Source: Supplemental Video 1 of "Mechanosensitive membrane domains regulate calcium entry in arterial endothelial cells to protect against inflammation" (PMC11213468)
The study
The authors culture human aortic endothelial cells (HAECs), the cells that line the aorta, as confluent monolayers in flow chambers, expose them to steady laminar flow, and ask how sustained flow affects membrane organisation, calcium signalling and inflammatory state.

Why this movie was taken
It is part of the basic description of calcium in living cells under flow, and shows a wide field of the monolayer. The cells express the calcium reporter GCaMP (green, brighter when intracellular free calcium rises). They were conditioned with unidirectional laminar flow for 48 h before imaging, so they are already flow-aligned, and high laminar flow (20 dynes/cm2) continues during the recording. No drug is listed for this movie. Single panel, fluorescence microscopy with an LED light source and CMOS camera. The recording covers 30 min; the methods give one image every 3 s, but the movie file may not keep every image. No clock is visible in the frames supplied, and the flow direction is not marked. Scale bar 50 µm.

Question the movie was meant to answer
Does calcium change over time in cells of the monolayer under sustained flow, and if so, in which cells, where within them and with what timing?

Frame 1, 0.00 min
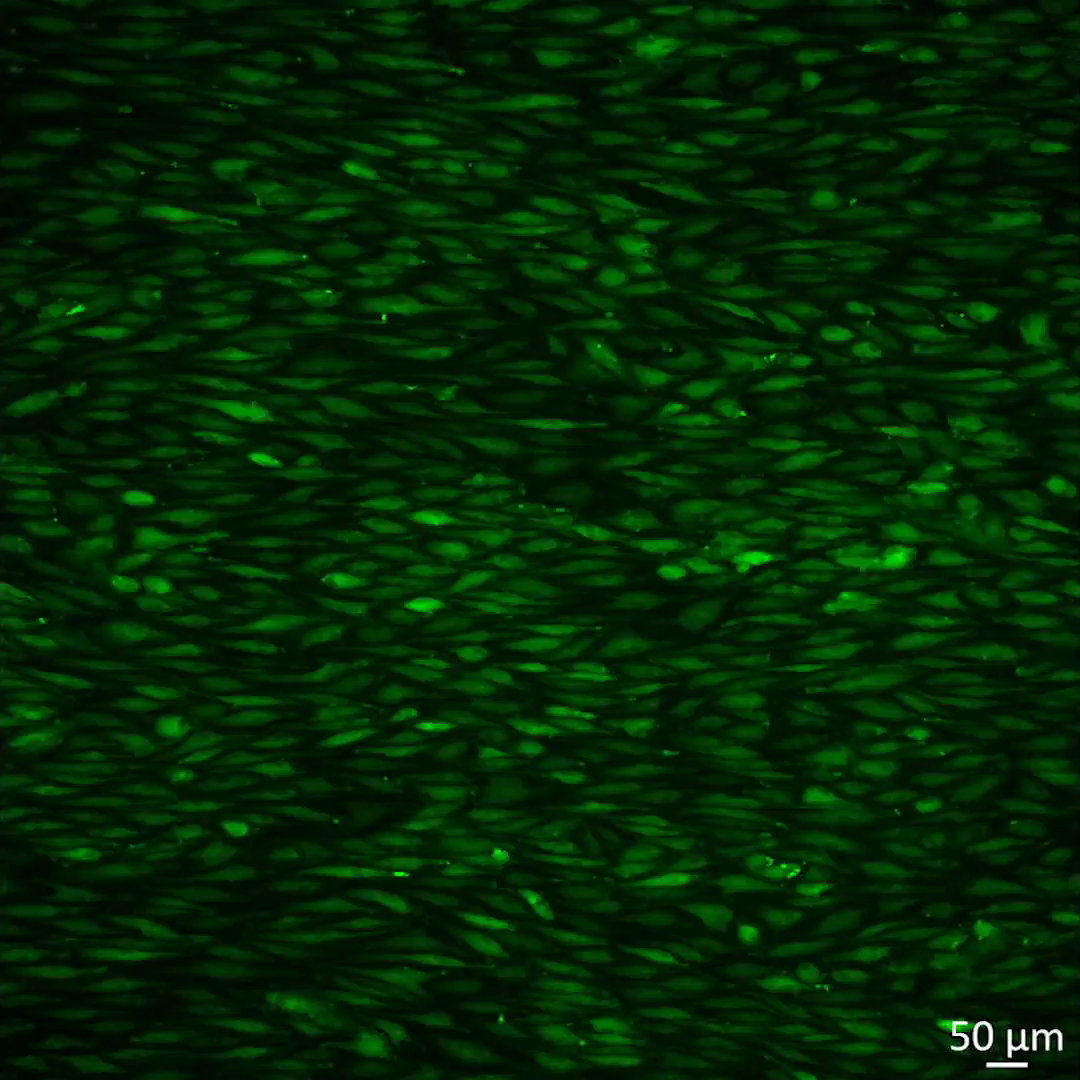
These human aortic endothelial cells form a confluent sheet that senses the drag of fluid across its upper surface. In endothelium generally, shear opens calcium entry routes, such as Piezo1, TRPV4 and ATP-gated P2X4, and can trigger IP3-driven release from the ER, while SERCA and plasma-membrane pumps restore low cytosolic calcium. The rises feed eNOS and other flow responses, and in other work they often begin locally, near caveolae-rich membrane at one end of the cell. The first minutes of flow onset are long past here, so the experiment asks whether cells adapted for 48 h fall silent or keep signalling under constant force.

The monolayer is in its flow-adapted state: most cells are slender spindles sharing one long axis, which is presumably the flow axis, though this cannot tell upstream from downstream ends. A minority are rounder or less well aligned. GCaMP is dim to moderate in most cells and spread through the cell body, consistent with low resting calcium, with scattered brighter cells and no coherent wave or band across the sheet. A single frame cannot say whether those bright cells are mid-transient or simply express more reporter or are thicker; only change over time within the same cell will separate these.

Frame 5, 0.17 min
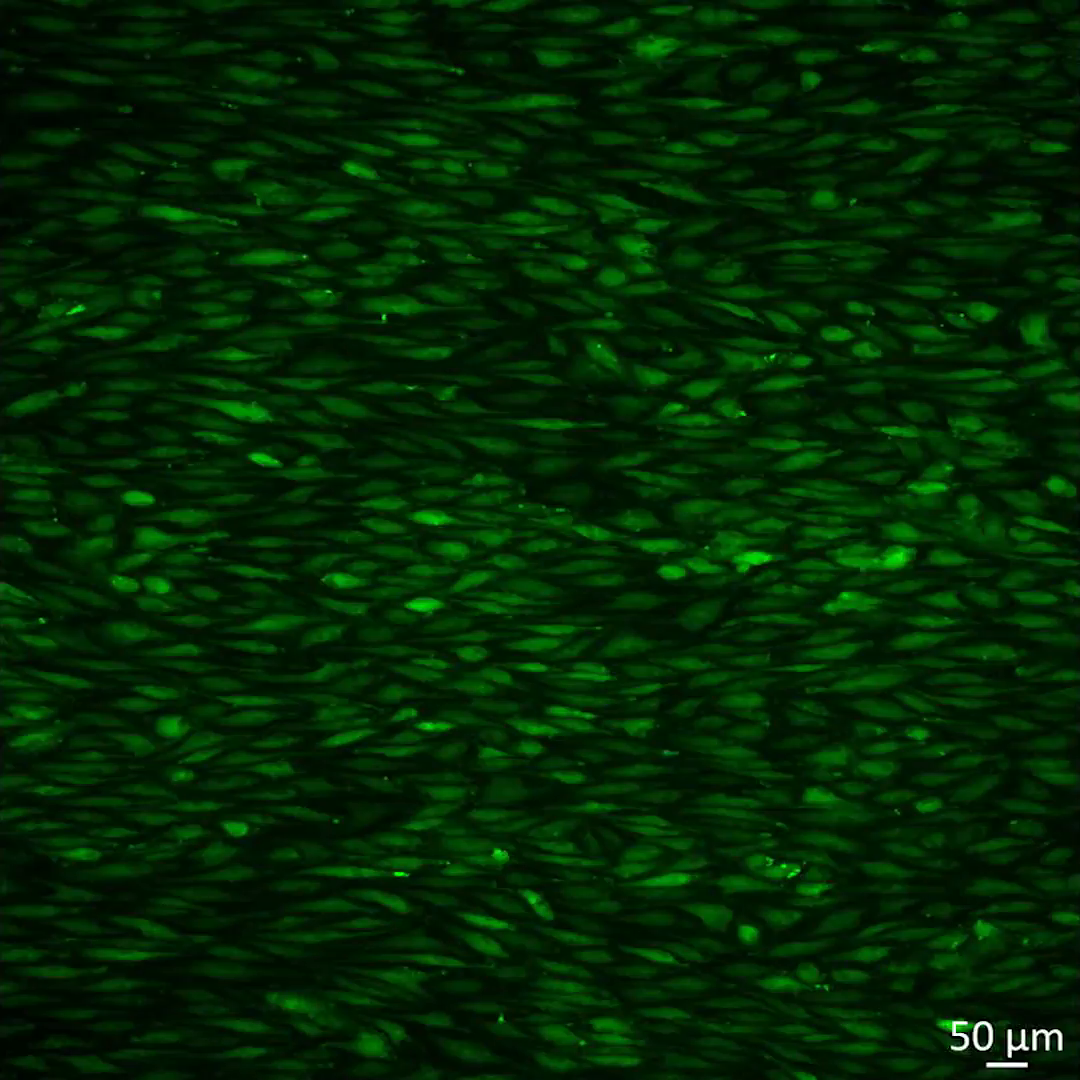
The monolayer cannot yet be followed in time: the recorded picture is renewed only about every 15 s, so this view at 0.17 min is still the same snapshot of the cells as at the start. The unchanged GCaMP therefore says nothing about whether cells signalled during these 10 seconds. An influx or release event that pumps cleared within a few seconds could pass between two pictures unseen.

What the snapshot does hold is the spread of signal among cells: dim to moderate reporter in most spindles, more in some rounder cells and small bright clusters, and no band of high calcium crossing several neighbours. That bright minority could be mid-transient, rich in reporter, thicker, or lastingly raised in calcium, and only the next renewed picture can begin to separate these.

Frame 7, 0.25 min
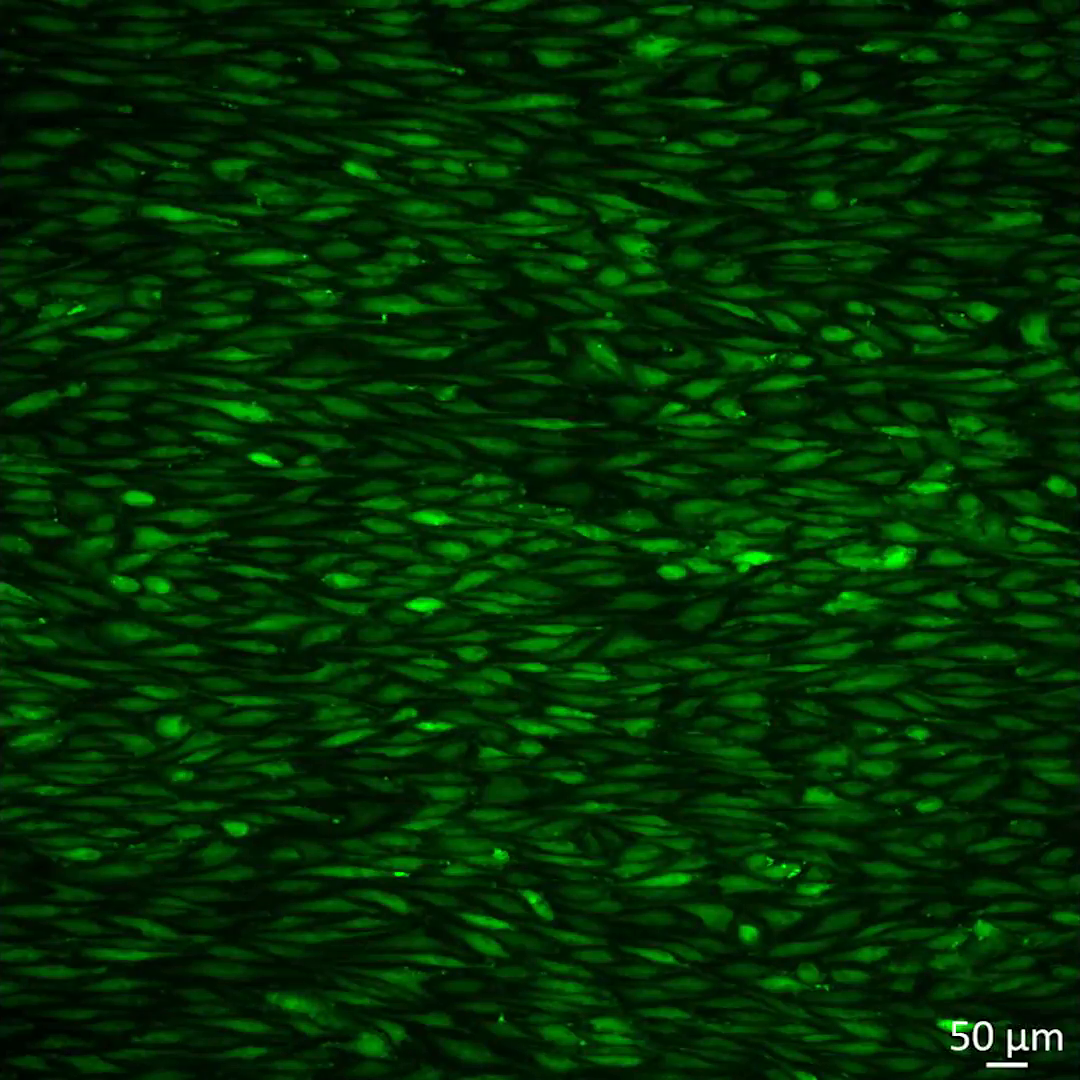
The monolayer already shows its first local signals. In this second picture of the cells, 15 s after the first, about five narrow cell ends or edges are brighter than before, each roughly 10–20 µm long, while at least as many similar spots elsewhere have dimmed. Such a pattern fits calcium entry or ER release opening in small regions of separate cells and being cleared by buffers and pumps, with no front spreading between neighbours.

Over this lies a single step of about 20% in every cell and in every part of the sheet alike, bright and dim cells keeping their ranking. Endothelial cells usually differ in the delay and size of their responses, so an increase this uniform is almost certainly a change in illumination or display rather than a calcium rise, and it should be set aside when judging which cells signal.

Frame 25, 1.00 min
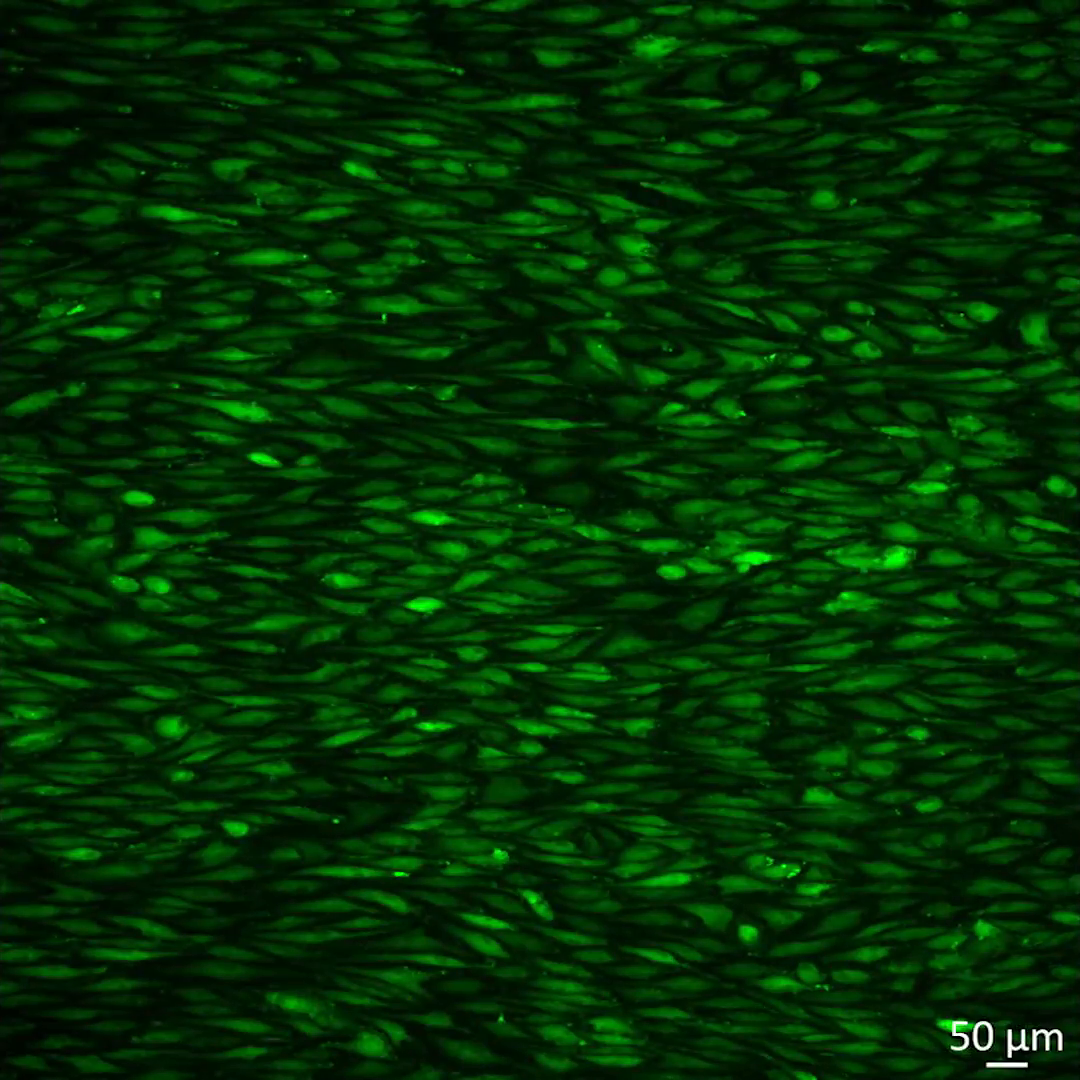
Single cells across the monolayer signal locally and out of step. Over 45 seconds, some 29 short GCaMP streaks or patches appear at about 26 narrow cell ends or edges, most in one picture only, while neighbours hold steady. One spindle's tapered tip near the middle of the sheet's left half roughly triples at 0.75 min and is back at baseline at 1.00 min. With one picture every 15 s, its rise and clearance took less than 30 seconds, and any growth within 0.75–0.99 min is video encoding. Calcium entry or ER release is probably confined to a small region and cleared by buffers and pumps before it fills the cell.

One cell behaves differently: at 1.00 min a spindle near the left border brightens by about 15% along its whole length of roughly 90 µm, so a rise can occasionally spread through a cell body without reaching neighbours. Bright rounder cells stay constant, which argues against brief spikes there.

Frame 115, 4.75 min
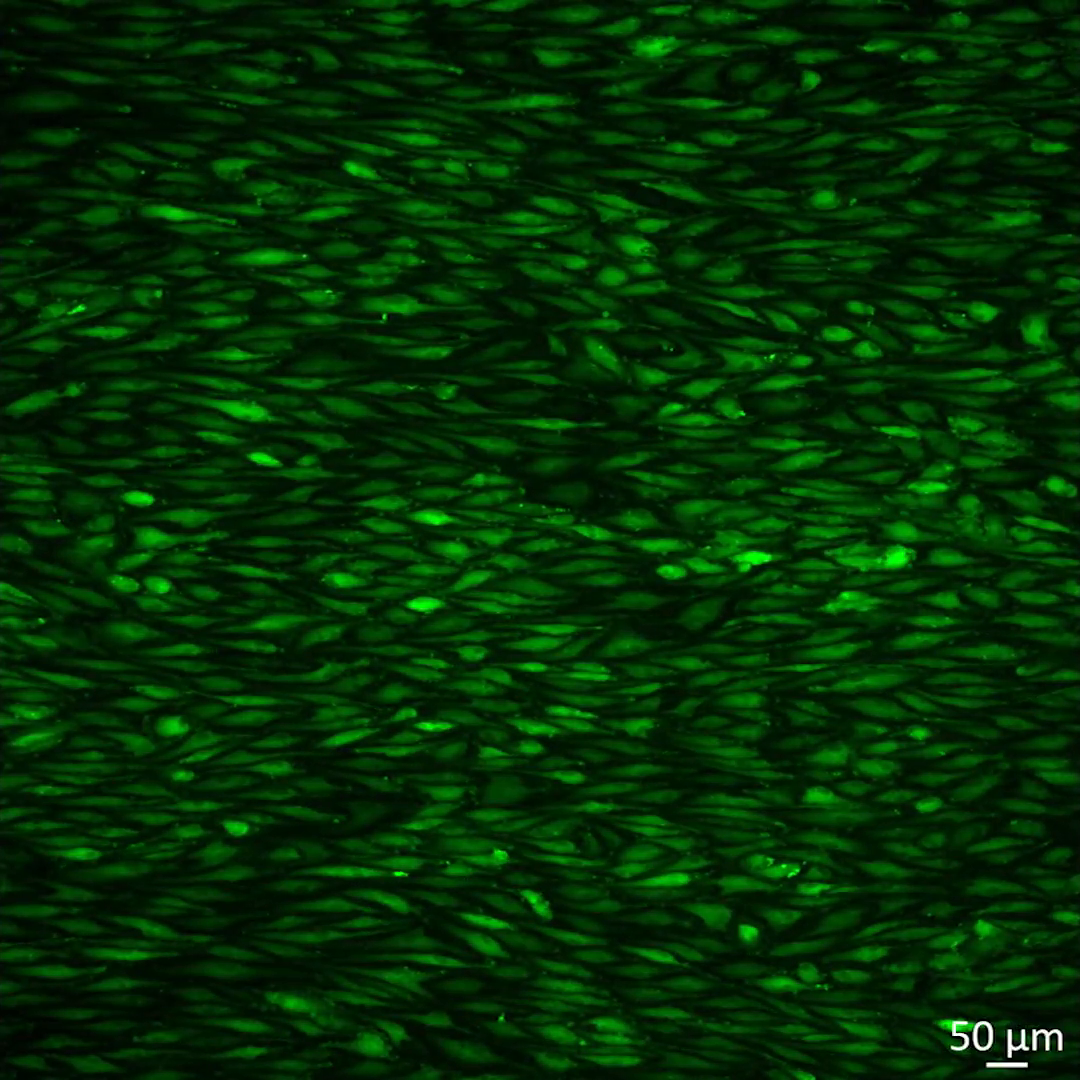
Cells keep firing brief local calcium signals, and some fire again from the same place. Between 1.25 and 4.75 min about 82 signals arise at some 65 sites, 13 of them more than once. A narrow cell end in the lower right flashes at 2.00, 3.50 and 4.75 min, and one in the upper half at 1.25, 2.00, 3.00 and 4.75 min. The tip that lit at 0.75 min lights again at 2.75. Return to the same spot, with the cell unmoved, speaks for a membrane or ER site that reopens after calcium is cleared, and against chance debris.

The active places are mostly ends facing one way along the shared axis, so the cells appear polarised as well as aligned. The unmarked flow hides whether that end is downstream. Calcium in the left-border spindle returns to baseline by 1.75 min. Cell bodies mostly stay level, although one broad cell below mid-sheet rises modestly more than once. No wave crosses the sheet.

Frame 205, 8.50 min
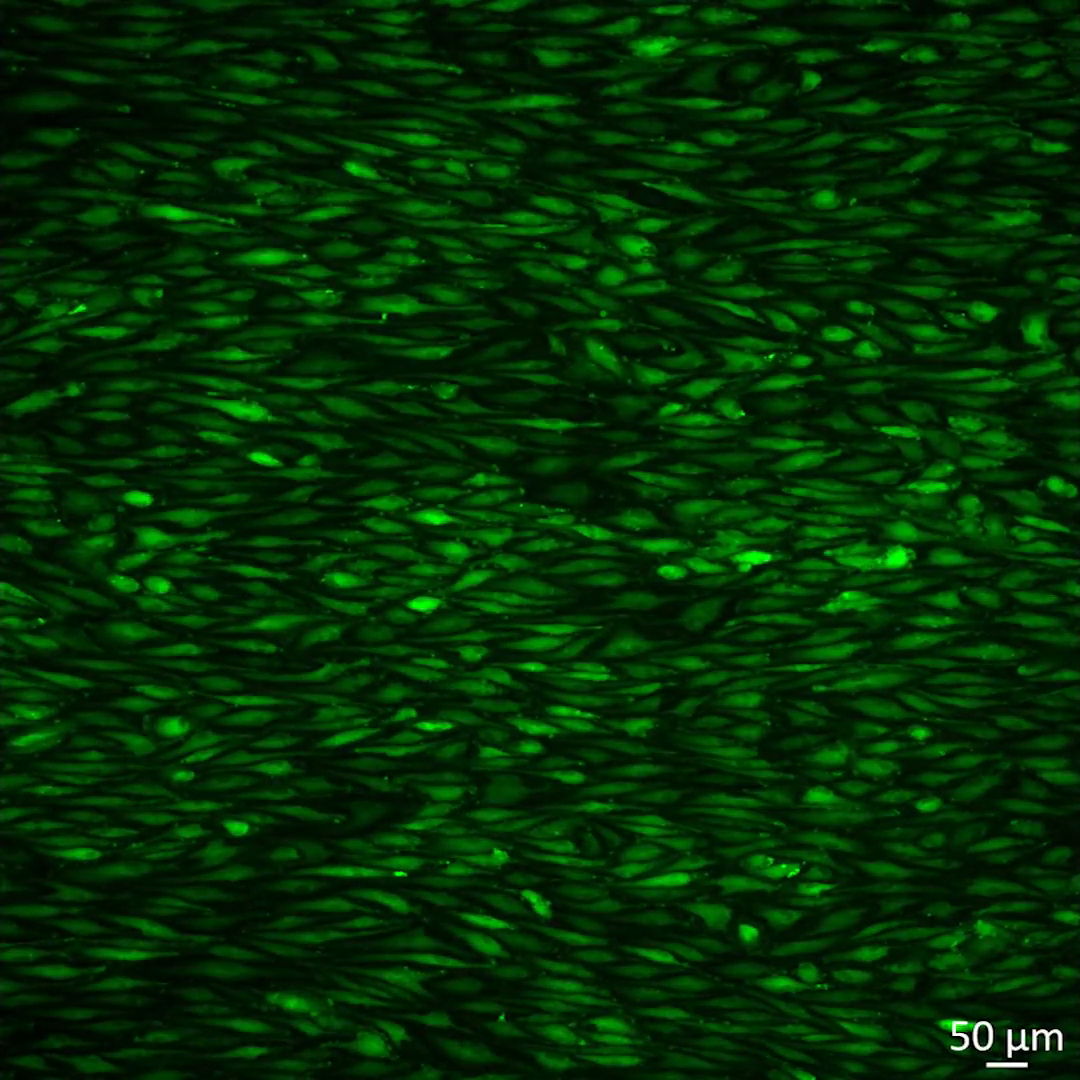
The monolayer continues to signal locally at a fairly even pace: about 62 brief GCaMP rises at some 51 sites between 5.00 and 8.50 min, half of the sites having fired earlier. Most last a single picture, and in one upper-half cell end they return at 5.75 and 6.75 min, about a minute apart. This looks like a refractory cycle, probably of channel recovery and store refilling, in each cell independently.

The extent of the rises varies. At 6.25 min a streak about 40 µm long runs along one narrow cell, and at 8.00 min a bright cell near the centre of the sheet doubles over much of its body, then is back at baseline 15 s later. The broad cell below mid-sheet, left of centre, rises again at 6.50 and 8.00 min. Calcium can thus occasionally fill a larger part of a cell, still without recruiting neighbours. Bright rounder cells hold their level, and drift of overall brightness is only a few percent, too small and uniform to be a coordinated fall in calcium.

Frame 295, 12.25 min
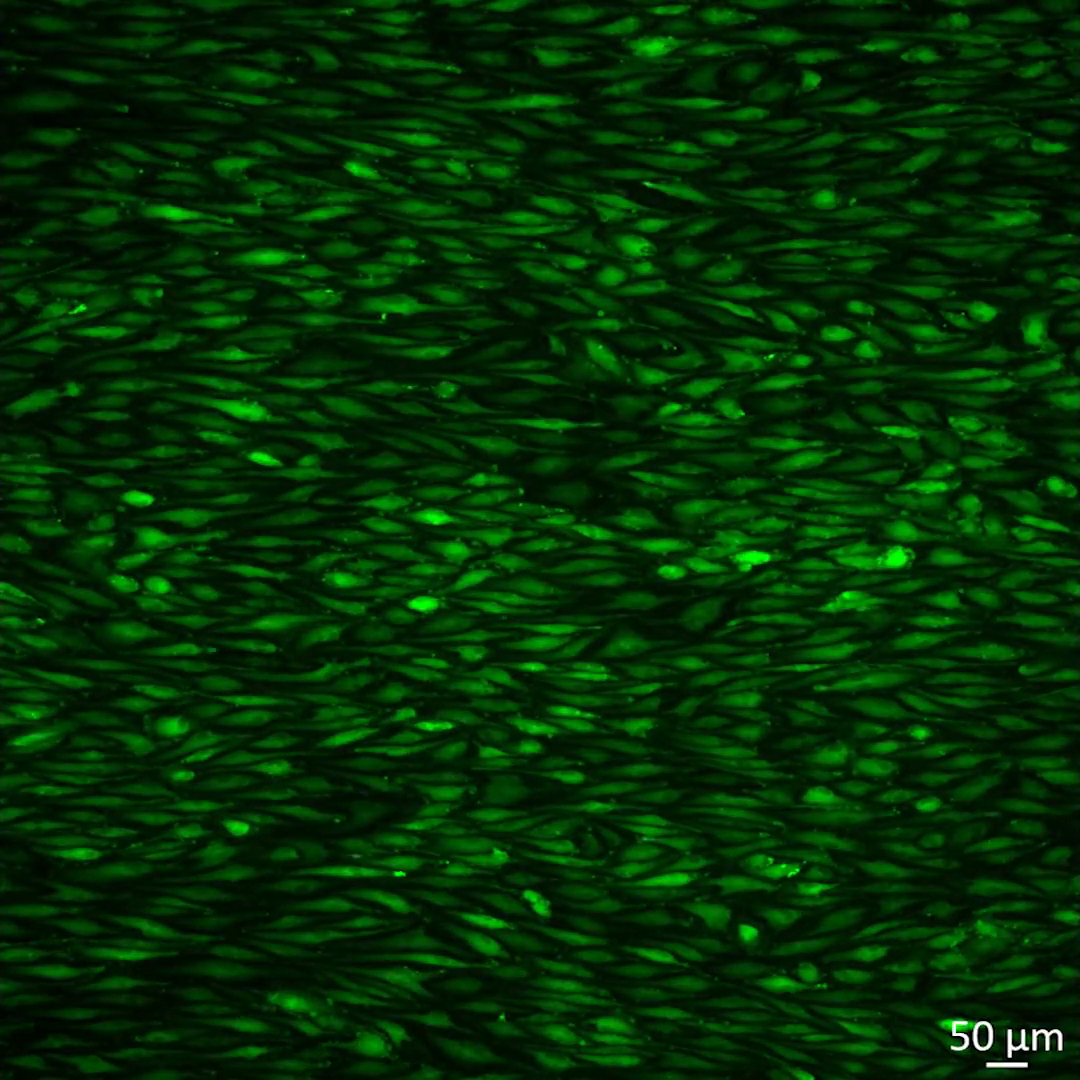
Local calcium signals keep appearing throughout the sheet, about 82 at some 63 sites between 8.75 and 12.25 min, and more than half of these sites had fired before. The narrow cell end just right of centre in the upper half, beside a very dim cell, lights at 12.25 min as the third signal there in this interval, after 10.50 and 11.50 min. A site that was silent earlier can therefore begin a run of repeats about a minute apart, as if the cell had entered an active phase.

The lower-right end also fires again at 11.25 min, with a streak of about 40 µm. At 12.25 min a dozen or so scattered ends are lit together, but they are not a spreading group, so this looks like chance overlap of independent cells rather than a wave. Most rises remain at cell ends, with cell bodies and bright rounder cells level, which suggests that entry or release sites are concentrated there and that pumps limit spread.

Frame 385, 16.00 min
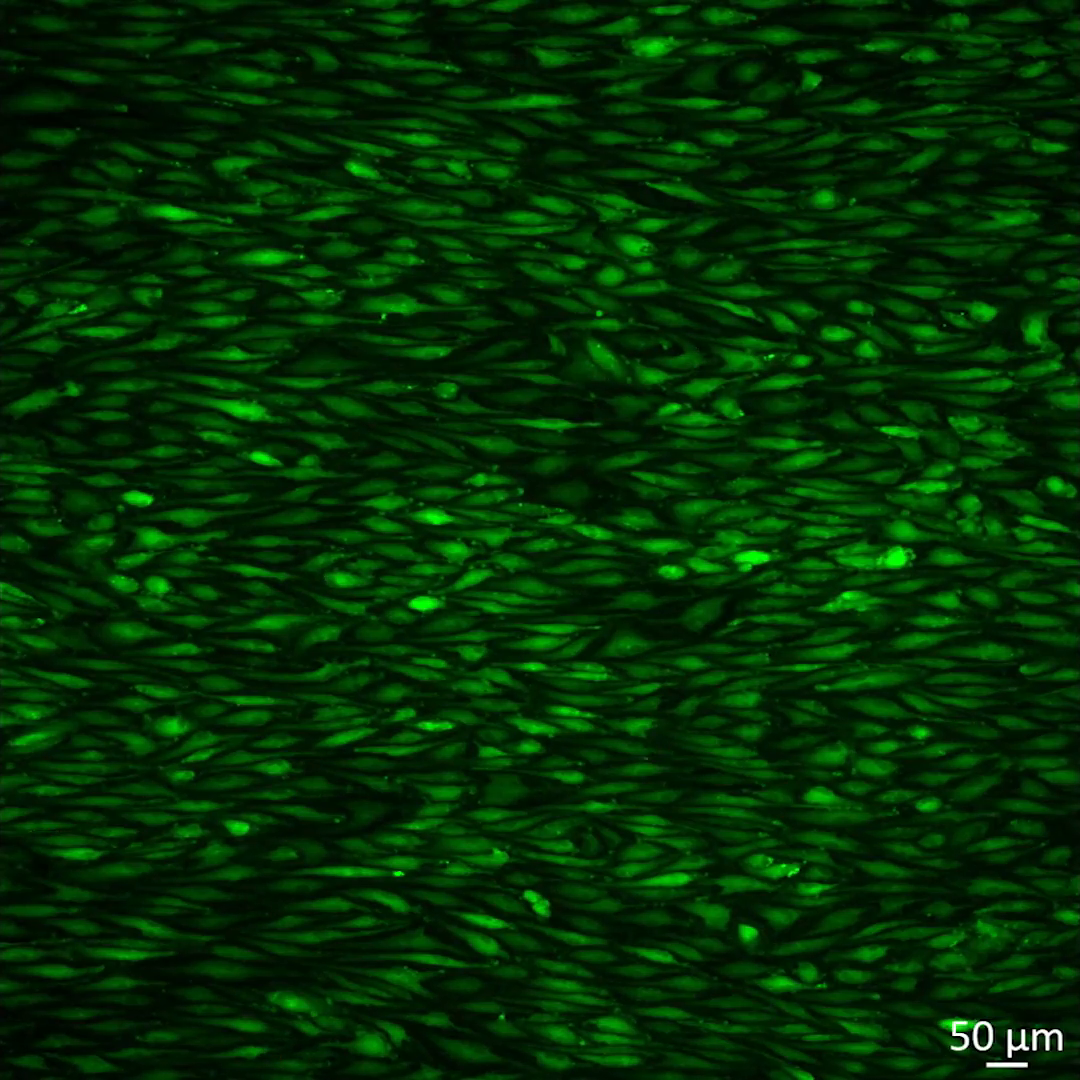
The active cell ends switch off and on again rather than falling silent. The site beside the very dim cell in the upper half is dark after 12.25 min but fires at 13.25–13.50, 14.50 and 15.50–15.75 min, so calcium there is repeatedly admitted or released and then cleared, usually within one or two pictures 15 s apart. A small end in the left half that shows at 13.50 min about triples over roughly 18 µm. It also fired at 1.00 and 11.75 min, and this return to one place makes a calcium signal more likely than chance debris.

Across the sheet about 93 signals arise at some 70 sites in this interval, 43 of them active before. Different cells keep different rhythms and none entrains its neighbours. Sustained shear thus appears compatible with intermittent calcium bursts at single cell ends, with most cell bodies and the bright rounder cells level. The one-way bias of the active ends persists, more weakly here.

